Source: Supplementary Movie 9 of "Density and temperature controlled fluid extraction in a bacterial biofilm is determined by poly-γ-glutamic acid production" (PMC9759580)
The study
The authors place a 3 µl drop of Bacillus subtilis on MSgg agar, a biofilm-promoting medium, let it dry, and film the first hours of colony biofilm growth. They compare the wild-type isolate NCIB 3610 with strains altered in the extracellular matrix.

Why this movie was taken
It belongs to a set on matrix mutants. The text points to strains lacking either BslA (a hydrophobin-like surface protein) or TasA (a fibre protein); the file does not say which, and another matrix mutant, such as one lacking the matrix repressor SinR, cannot be excluded. It is a single brightfield view, without fluorescent markers, taken from below through the agar. Part of the colony and its outer edge fill the upper frame; bare agar is below. The printed clock runs from 0 to 402 min over 135 frames, about 3 min apart. Incubation was probably at 38 °C. No scale bar is visible.

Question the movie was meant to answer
How do the interior and the edge of the colony change over the first hours when the matrix is genetically altered?

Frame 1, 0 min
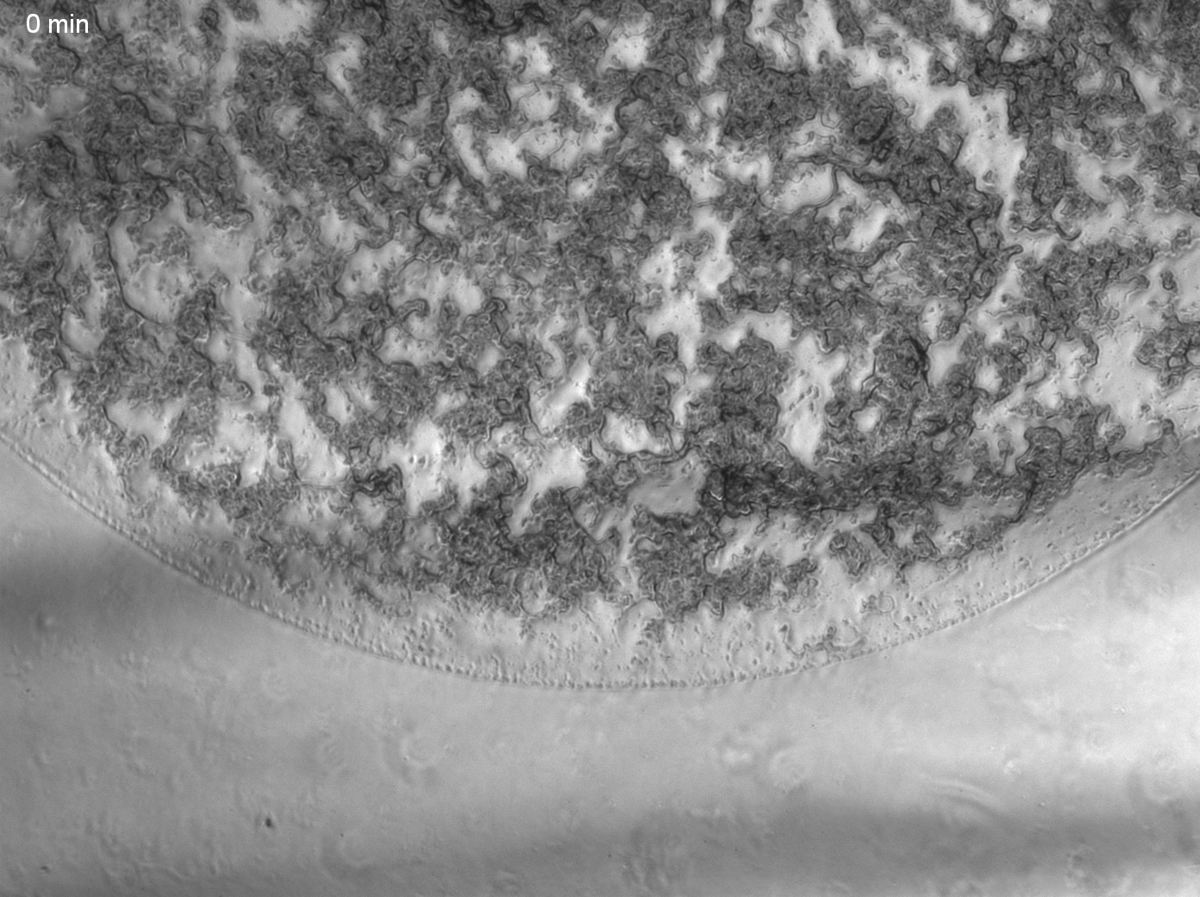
This is a *Bacillus subtilis* colony at the start of biofilm growth, its cells newly settled on agar from a dried drop. In wild-type biofilms, motile single cells give way to non-motile chains as SinR's repression of the matrix operons is relieved. The cells then secrete exopolysaccharide and TasA fibres, which hold them together, while BslA coats the surface with a water-repellent film. The matrix also helps a colony spread, partly by drawing water osmotically from the agar. The experiment asks how growth inside the colony and advance at its edge change when this matrix is altered.

At present the cells cover the agar unevenly. Most of the biomass lies in dense clumps that look like tangles of curved strands with cord-like borders, separated by nearly empty gaps. Toward the edge, small scattered cells or short chains occupy a sparse rim, and a thin row of them marks the smooth outer boundary, probably pinned there as the drop dried. The agar beyond is uncolonised.

Because the clumps exist at time zero, growth on the agar did not make them. Three other drops filmed in this study, strains not stated, start as much more even lawns, so drying alone is an unlikely cause and these cells were probably already chained or aggregated in the liquid culture. Such clumping would fit the matrix-overproducing cells known from *sinR* mutants, but this frame cannot identify the strain or show matrix directly.

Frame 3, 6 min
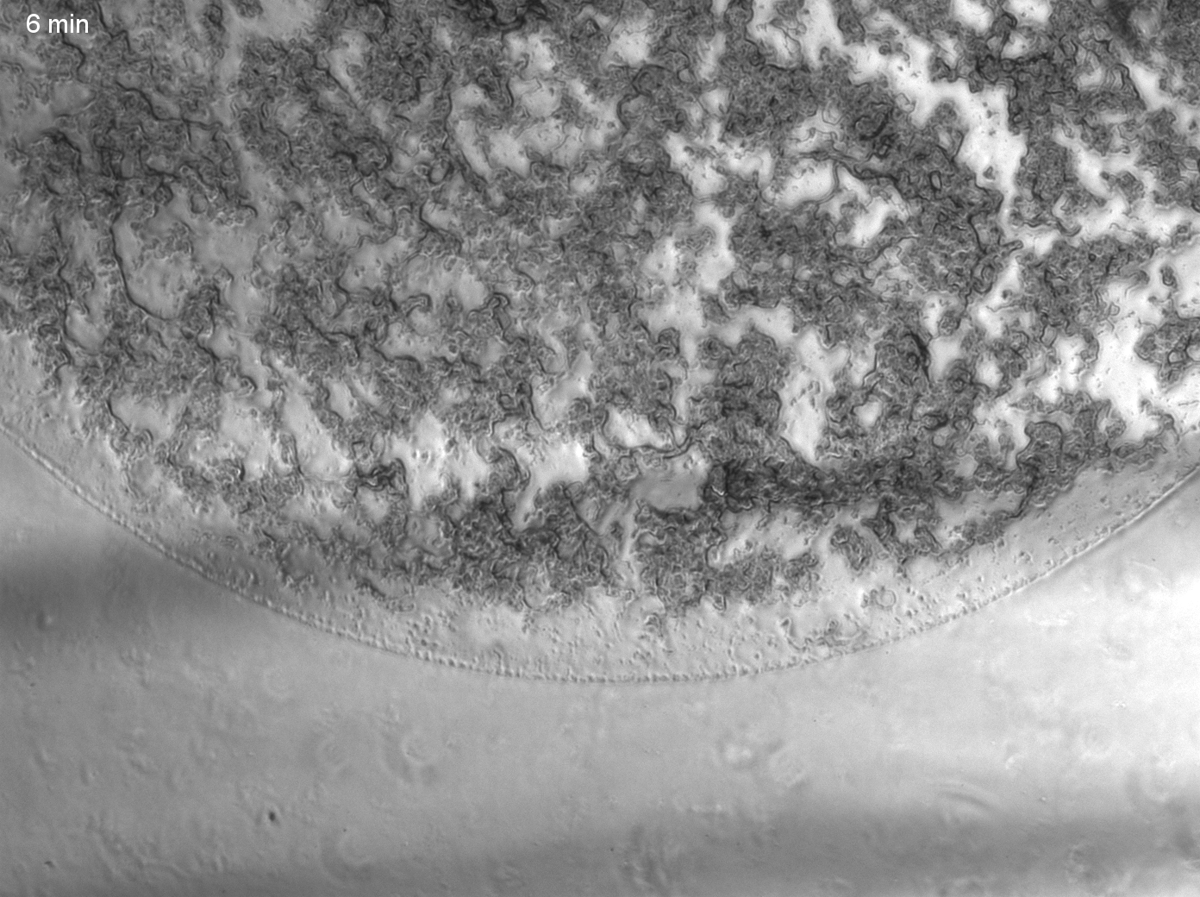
The colony has not visibly grown or spread in these six minutes. The clumps keep their outlines and cord-like borders, the gaps between them stay open, and the outer row of cells still marks the same boundary. The slight displacement of that edge is shared by marks on the bare agar, so it is settling of the gel or stage, not retreat. The gaps grow brighter toward one flank but slightly dimmer toward the other, so this is probably a change in lighting or in the thin liquid film, not a gain or loss of cells.

This stillness is informative. Swimming *B. subtilis* would cross distances like these gaps in seconds to minutes, yet the recognisable clumps and rim cells keep their relative positions. The biomass is therefore largely immobilised, probably by drying, chaining or adhesion; the frames cannot separate these. The interval is also shorter than a typical doubling time, and cells moved from liquid culture onto MSgg may still be in lag, so little new biomass is expected yet.

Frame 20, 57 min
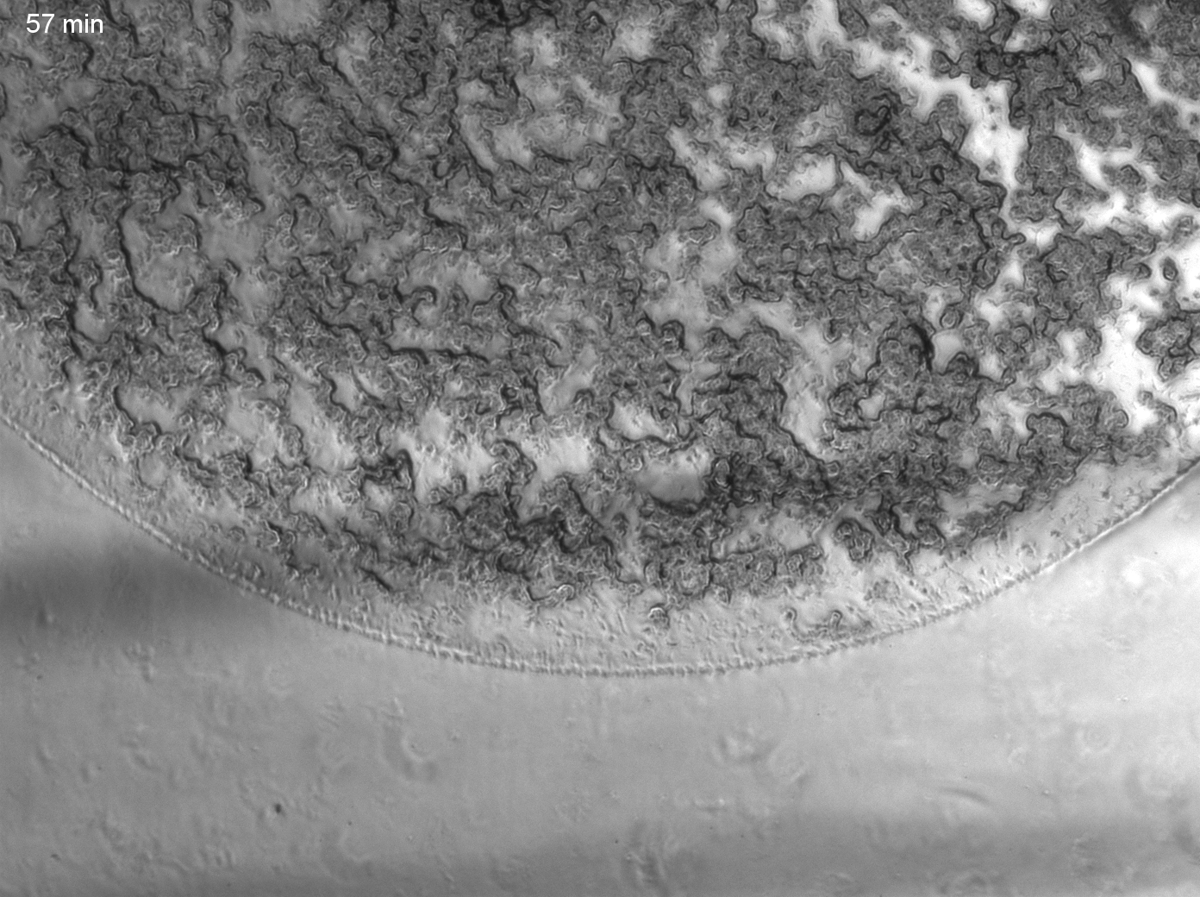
The cells have left any lag and are growing in place, while the colony's edge stays where the drop left it. The clumps keep their positions, but their tangled texture coarsens gradually, more plainly after about 30 min. Their cord-like borders thicken and darken, and small gaps narrow while the widest channels stay open. Growing, dividing cells that remain attached would do this: as chains lengthen between fixed neighbours, they probably buckle, fold and pile up. Focus or lighting could add some darkening, but not the encroachment into gaps.

In the sparse rim, many cells now look longer or form short streaks, and the outer row has become thicker. It nevertheless holds the same boundary once the shared drift is removed. New biomass is therefore filling space inside the colony before pushing outward, probably because the dried contact line and capillary forces still confine it. An hour allows perhaps one or two doublings, so matrix newly made on the agar need not yet contribute much, and the strain remains unresolved.

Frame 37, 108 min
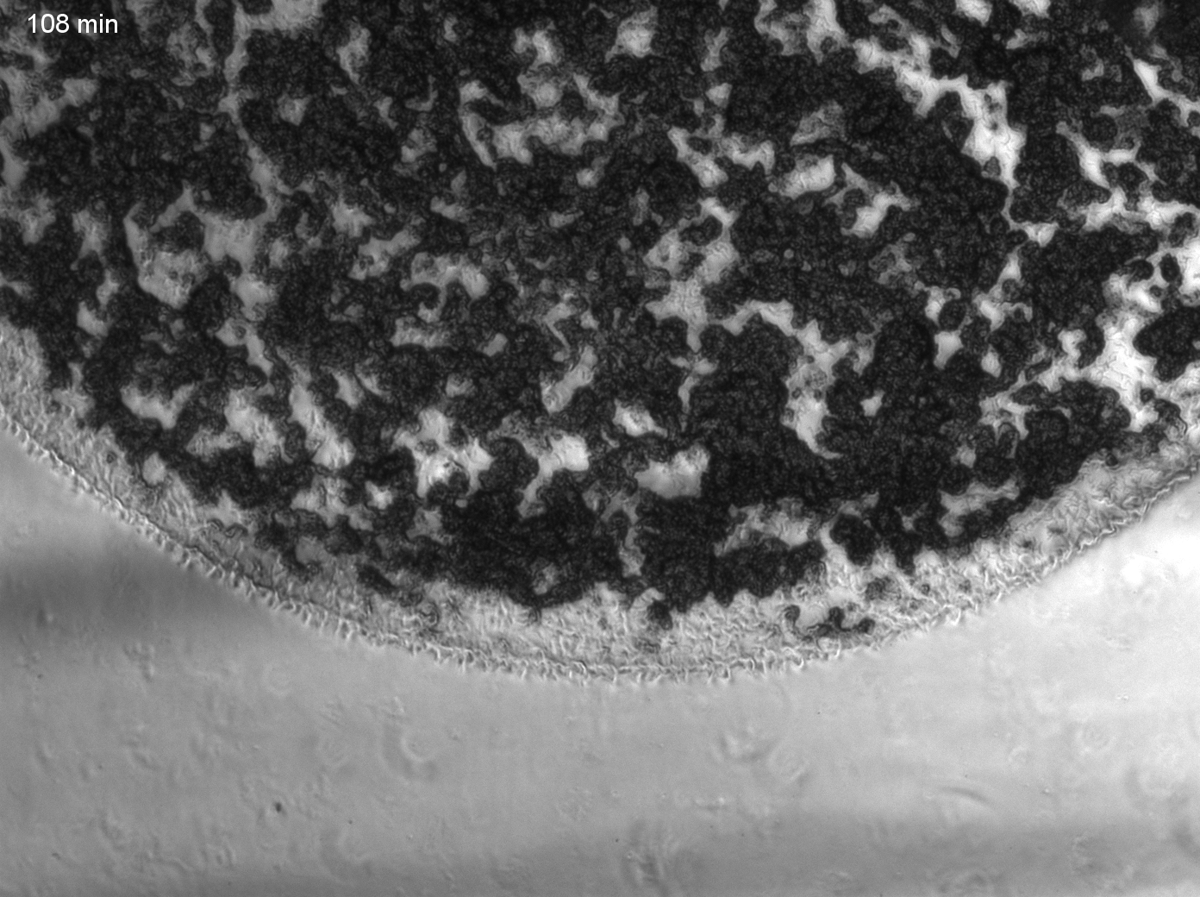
The clumps are now thickening into multilayered masses. They become nearly opaque, slowly at first and then quickly after about 85 min, while the bare agar keeps its brightness, so the cells themselves are blocking more light. The main channels between clumps narrow only partly and keep their layout. Much of the new biomass is therefore probably stacking vertically: dividing cells held by neighbours and adhesion buckle upward when they cannot slide apart. Exponential growth would make this accelerate, though denser packing or new matrix could also add to the scattering.

In the thin rim, the scattered short cells have grown into a nearly continuous mat of curved, interwoven strands, probably unseparated chains. The outer row has roughened into small loops that bulge just past the old boundary, as elongating chains would if compressed along a confined edge. The edge is thus beginning to yield locally, but has not yet advanced as a front. Chaining also occurs in wild type, so the strain remains unresolved.

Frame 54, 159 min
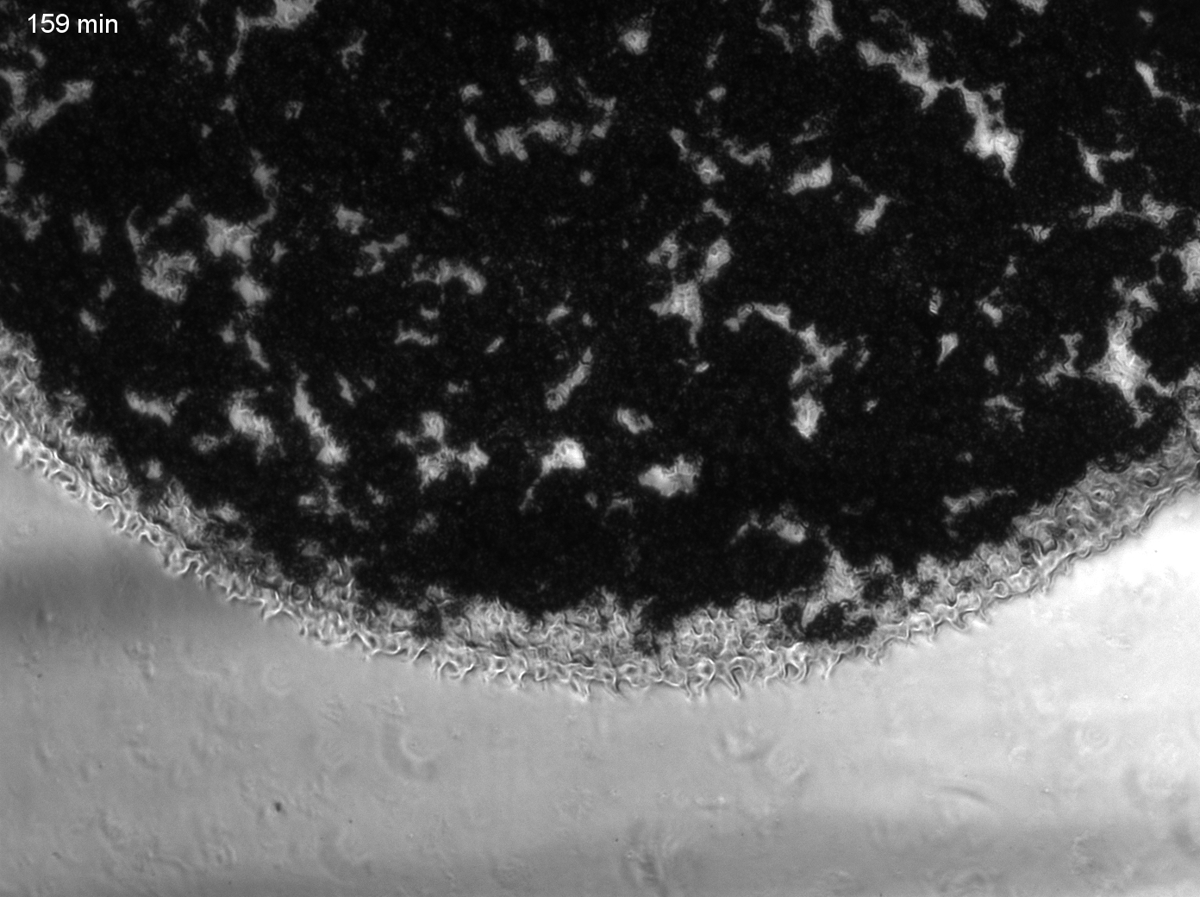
The separate clumps are merging into a nearly continuous, multilayered colony as growing cells close the spaces between them. Narrow channels shut first, breaking the network into isolated pockets. The widest gaps shrink from their margins and darken patchily within, so the thin layer of cells lining them is probably growing too. The pockets keep their places, which points to local growth rather than clumps sliding together. The clumps now pass only about a tenth of the light that bare agar does, so further vertical thickening becomes harder to gauge there.

At the edge, the fine loops gradually enlarge into coarse, interlinked folds and outward-pointing teeth. Against fixed marks on the agar, the boundary has advanced slightly, by only a small part of the rim's width. Lengthening chains, still linked to neighbours, probably buckle and push outward. In other *B. subtilis* work, looped chain bundles push themselves away from the colony and need both surfactin- and matrix-producing cells [PMC4403855], but neither product is visible here. Growth still fills the interior faster than it expands the colony.

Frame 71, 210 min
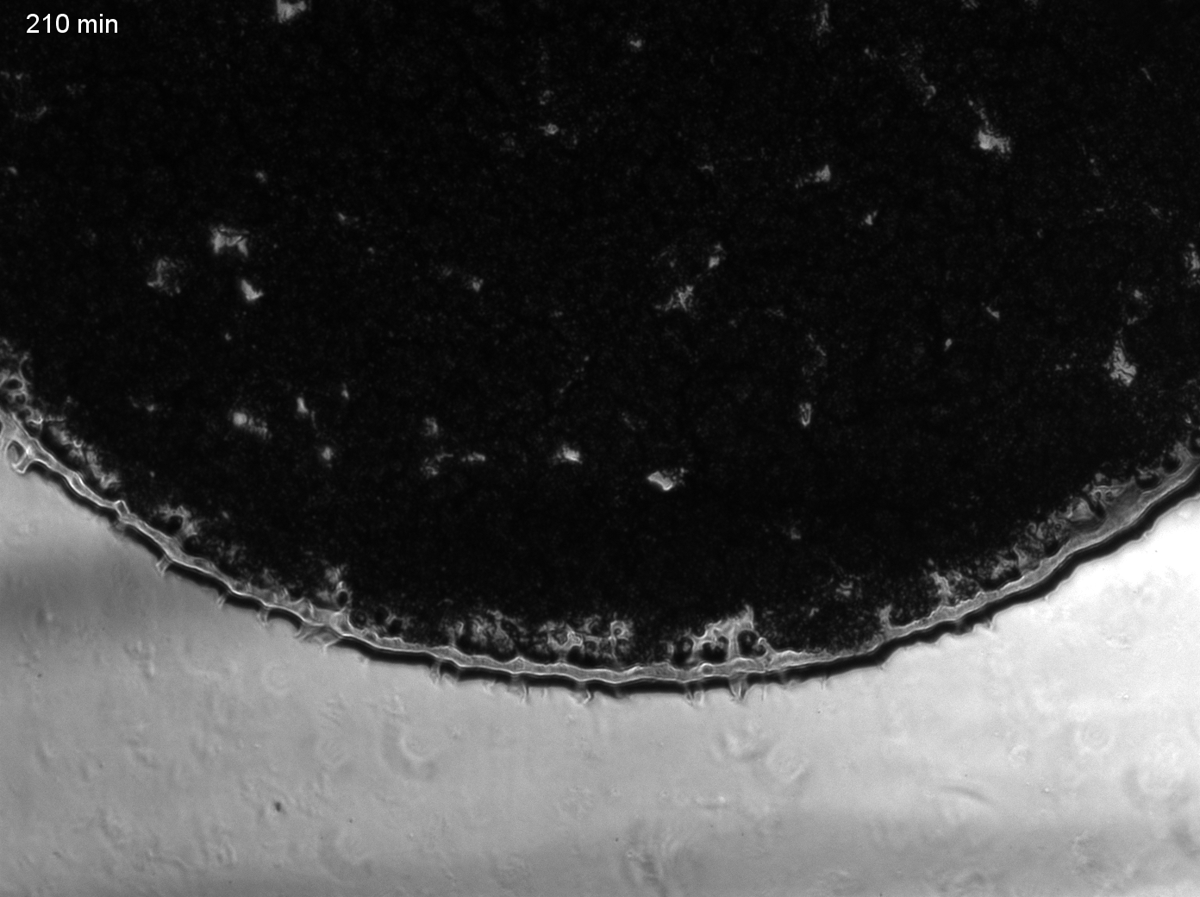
The colony edge is changing from a ragged fringe of chains into a smooth, raised margin, while growth closes the last openings inside. A dark band with a bright inner line starts as short segments beside the densest parts of the rim at about 180 min, then lengthens and joins along nearly the whole edge by 210 min. This pattern probably marks a steep, curved surface refracting light, as a liquid meniscus or thick wet layer would. Osmotic water uptake driven by matrix or other solutes, surfactant wetting, or simply taller cell layers could each produce it; brightfield cannot separate these.

The boundary itself has barely advanced, and chain-like teeth still project beyond the band, so the margin is steepening more than spreading. Behind it, the opaque mass takes over much of the thin rim, where small dark, rounded patches appear first, probably local stacking of folded chains. The interior pockets shrink steadily in place to a few remnants, supporting local growth. A smooth edge does not identify the strain.

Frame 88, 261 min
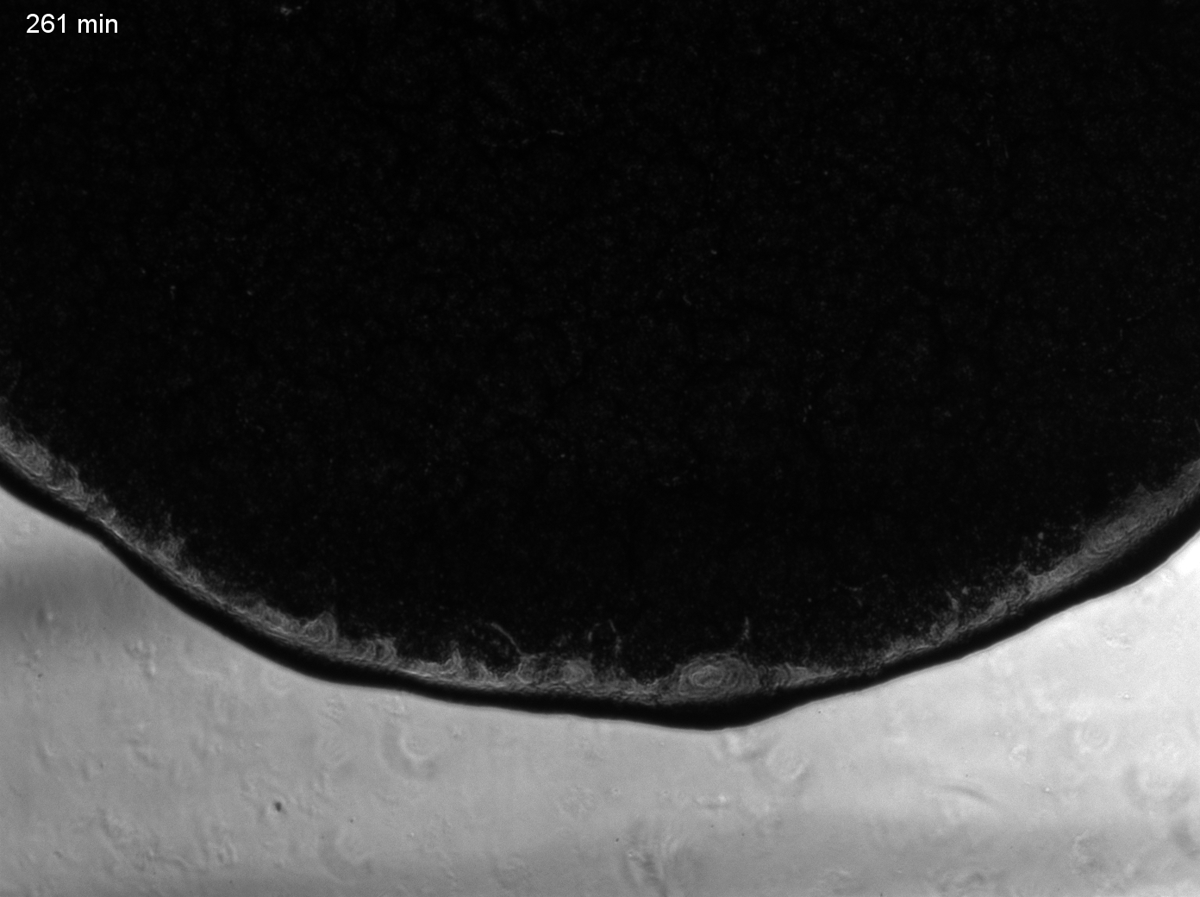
The colony has begun to expand across the agar as a front, led by a margin of coiling chains. Measured against fixed marks on the agar, the edge advances along nearly its whole length, and the smooth margin engulfs the projecting teeth by about 228 min. The advance then becomes uneven: one sector bulges forward after about 243 min while a neighbouring stretch lags, leaving a shallow notch. Growth pressure has probably overcome the pinning of the original contact line, more easily in some places than others.

Just behind the front, the ragged rim reorganises into a finely striated band. A whorl of nested loops starts forming at about 231 min in a thin, open part of the rim, and the bulge later emerges just outside it. Between 243 and 246 min several dark rounded patches abruptly give way to striated chains and the whorl enlarges, although the edge does not jump; compressed bundles may be slipping or refolding. Aligned chains that buckle as they lengthen probably build the whorl and push the edge outward. The dark outer band widens too, fitting a taller or wetter slope, though osmotic swelling and cell stacking remain inseparable. The last interior pockets close in place by about 252 min. Looped chains also occur in wild type [PMC4403855], so the strain stays unresolved.

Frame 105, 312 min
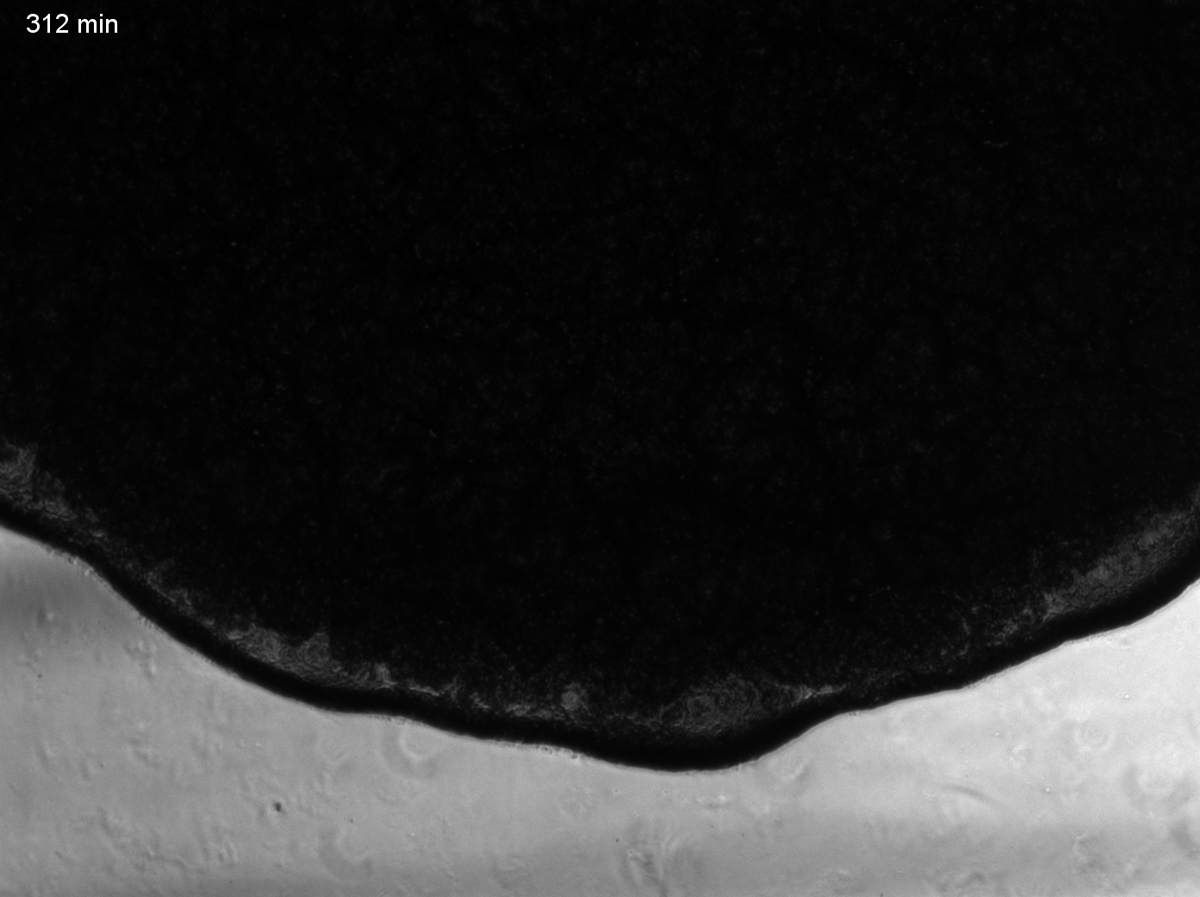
The colony keeps expanding outward, and its front is becoming scalloped because some sectors advance faster than others. Against fixed marks on the agar, the bulge advances about twice as far as the lagging stretch beside it, and the far flank about one and a half times as far, while shallower lobes form elsewhere. The bulge moves at a fairly steady pace, without obvious acceleration. This suggests that growth near the margin, friction or wetting sets the speed, rather than exponential growth of the whole colony. The margin is still mostly smooth, but a few short bristles, probably chain ends, roughen one flank and a shoulder of the bulge by about 312 min.

The faster sectors keep a broad translucent zone behind the front, whereas slower stretches are opaque almost to the edge. Perhaps biomass spreads sideways where the contact line yields and stacks upward where it holds. The nested whorls stay beside the same lobes but blur into a dim, mottled texture, probably as folded chains pile into more layers. Deep inside, the little light still transmitted shows a fine net of darker lines that sharpens in place, perhaps early folds or seams between packed chain domains.

